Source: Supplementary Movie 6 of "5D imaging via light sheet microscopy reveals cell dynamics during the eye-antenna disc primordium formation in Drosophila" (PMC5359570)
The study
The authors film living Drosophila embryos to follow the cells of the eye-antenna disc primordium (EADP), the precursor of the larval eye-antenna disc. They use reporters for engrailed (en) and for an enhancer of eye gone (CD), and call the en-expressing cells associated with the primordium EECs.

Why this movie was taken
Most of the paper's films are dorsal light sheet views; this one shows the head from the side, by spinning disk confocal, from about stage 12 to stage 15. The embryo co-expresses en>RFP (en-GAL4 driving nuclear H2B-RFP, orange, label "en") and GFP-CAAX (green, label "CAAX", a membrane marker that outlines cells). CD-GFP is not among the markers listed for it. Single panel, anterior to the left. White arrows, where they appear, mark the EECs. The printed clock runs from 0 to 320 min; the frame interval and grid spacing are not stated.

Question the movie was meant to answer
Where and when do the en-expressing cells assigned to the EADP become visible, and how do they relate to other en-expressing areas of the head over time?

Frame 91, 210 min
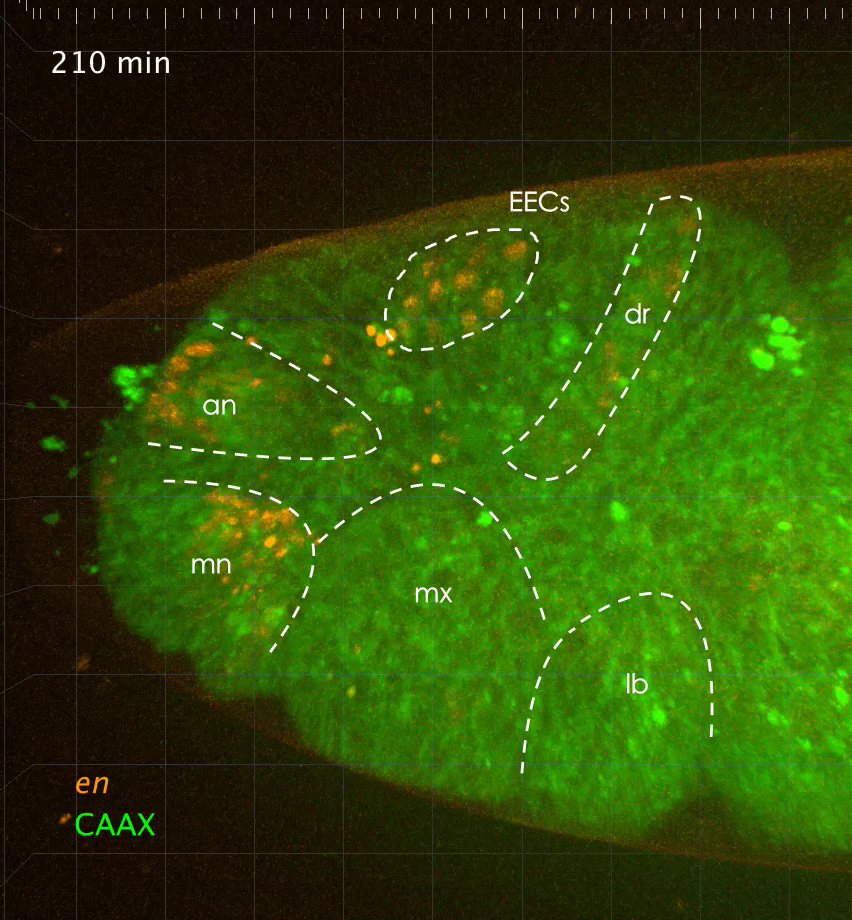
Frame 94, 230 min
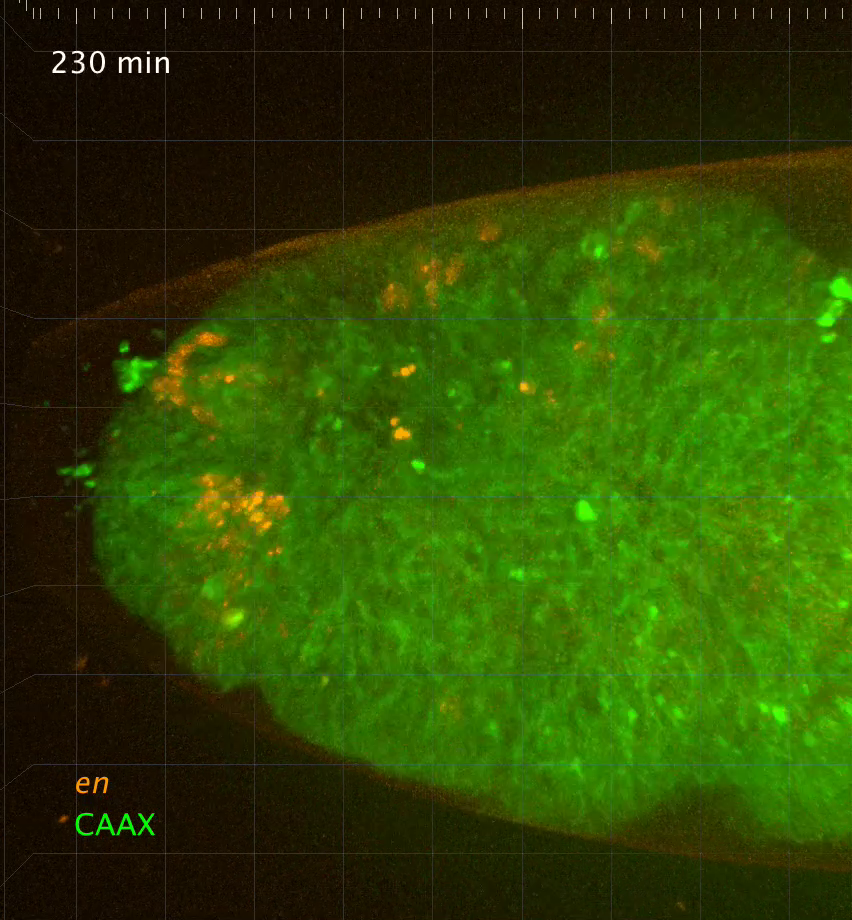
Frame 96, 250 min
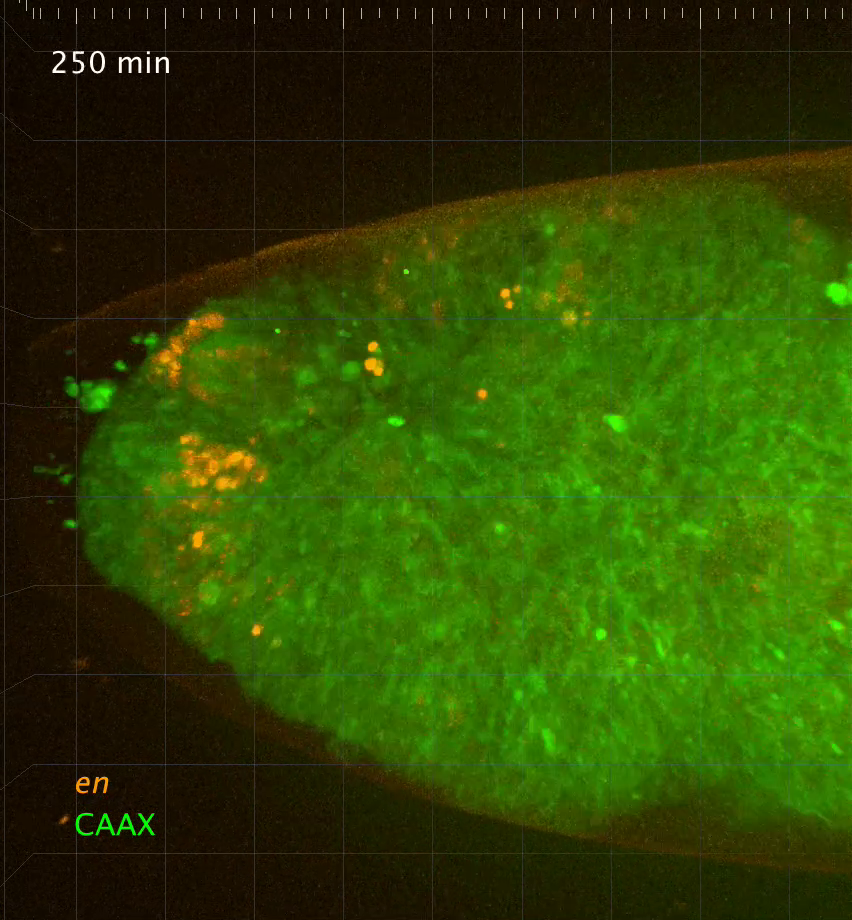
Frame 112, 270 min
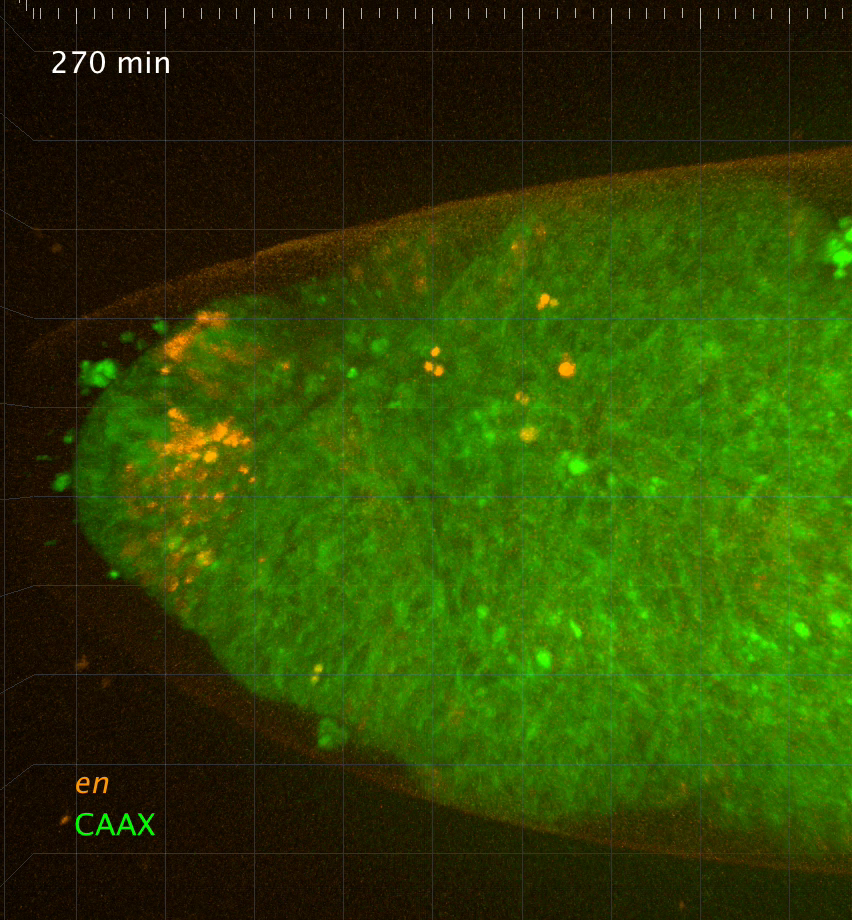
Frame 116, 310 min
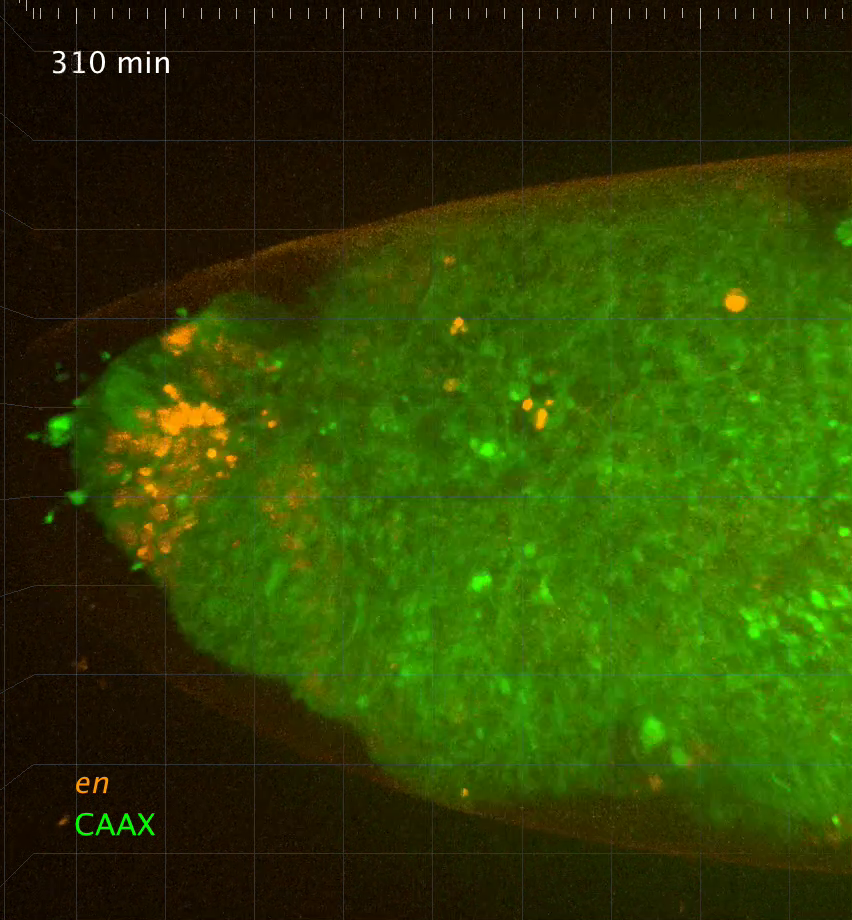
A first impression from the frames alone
EECs start to fade from view before the dorsal ridge reaches them. Seen: the EEC nuclei are brightest and most compact at 210 min. About half are no longer resolved by 230 min, the lower ones first, and the rest are dim by 250 min. The ridge en stripe is still clearly behind them and abuts their outline only at 260 min. Established: H2B-RFP is stable, so loss within 20 min is unlikely to be en switching off. Inference: the EECs may begin to sink or constrict on their own 30 min or more before contact, with the ridge then covering a group already moving inward. My notes favoured the ridge covering them, which fits the late loss but not this early one. The main rival is that the patch rolls toward the dorsal limb and leaves the viewed depth.

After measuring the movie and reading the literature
Eye-disc precursor cells dim before the fold arrives
In one side-view film the future eye-antenna disc cells dim before the neighbouring fold reaches them, most likely because they move up and toward the midline, away from the side camera, although a small early sinking was not excluded.

What decides the question was not available: the depth of each EEC nucleus below its own surface, its apical area, and tracked en-negative neighbours. The dimming below is seen; its cause is inferred.

The engrailed-positive cells of the eye-antenna primordium (EECs) enter the embryo during head involution, and the paper holds that the dorsal ridge pushes them in. The first reader saw them fade from the side before the ridge arrives and asked whether they sink by themselves.

In this one patch of one embryo, EEC contrast is 65-74 from 190 to 230 min and 22-43 in 4 of 4 frames from 240 to 270 min, while ridge nuclei stay at about 30-51 throughout (72 EEC and 64 ridge detections). Bleaching does not fit. At 270 min the ridge edge is, by eye, still behind the dim cells. The claim that half are lost by 230 min, lower first, fails: counts go 10, 10, 6, 7, 7, 7, 7, the remaining nuclei at 230 are bright and crowded, and no order appears. Some sharpness at 210 min is encoding.

I favour viewing geometry (70%). The patch halves its distance to the dorsal outline. Published tracks show movement toward the midline before the ridge in 6 of 6 primordia, with D-V rising in 5 of 6 and nearly flat in one; descent comes with phase IV. In the dorsal film, on the one side I measured, EECs do not fade before contact, and the paper's intensity plot shows no earlier loss.

Several measurements go against me. Contrast falls even at matched outline distance, and ridge nuclei show no outline effect (rho 0.13). Membrane signal in the EEC bins barely changes up to 240-250 min while red halves; it falls mainly just ahead of the patch, and 2 of 6 bins behind fall too. That is weaker support for rolling than I first wrote, and sinking would also give it. Movement toward the dorsal objective could brighten EECs and hide a shallow sink. Body-axis tracks do not give depth below a curved surface. I therefore put early sinking at 12%, up from 7%.

The source paper is the nearest known work: it plots the movement that would explain the dimming, and S9 shows this film without mentioning it. New is only the early side-view dimming in one film. Four searches found no report of ridge-free sinking. Verdict: real dimming, most likely a side-view effect.

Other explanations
(1) EECs sink or constrict on their own before contact (about 12%). For: dimming precedes the ridge; red halves while green in the EEC bins is almost unchanged to 240-250 min, as sinking beneath a surface would give. Against: D-V rises pre-contact in 5 of 6 primordia, falls only with phase IV; no fade in 1 of 1 dorsal side. Tracks are in body axes; rising D-V with falling M-L does not prove constant depth below a curved surface.
(2) Ridge covering is the early cause (about 8%). For: few late ridge detections, front edge not segmented. Against: edge behind EECs at 270 min by eye.
(3) Reporter loss or bleaching (about 5%). Against: ridge signal stable, S5b, H2B-RFP stable (established knowledge).
(4) Encoding, or display/rendering change (about 5% as main cause). Encoding explains some 210 min sharpness, not the selective EEC drop.

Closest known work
PMC5359570 (the source; opened) is the nearest known: same cells, same stages; medial and dorsal movement before, and downward movement with, the ridge. Left over as new: only that side-view EEC signal falls about 30 min before contact in this one film. PMC9836018 (eye-antennal disc: fission not fusion; keyword search only, no match) was not read, so I make no claim about its content. Four searches listed no paper on EADP sinking independent of the ridge; none of the other hits was opened.

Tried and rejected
Held versus moving frames (some 210 min sharpness is encoding). 'Lower ones first' by halves (no order). Limb distance as sole cause (rejected: matched-distance fall and no limb effect in ridge nuclei). En-negative green at matched limb distance as decisive proof of rolling (withdrawn: EEC bins barely change to 250 min and 2 of 6 rear bins also fall; fixed bins, not tracked cells). Elongated nuclei at 220-240 min as proof of tilt (rejected: also elongated in the dorsal film). Limits: hand-set ROIs, few late ridge detections, objects above contrast 100 excluded as debris.

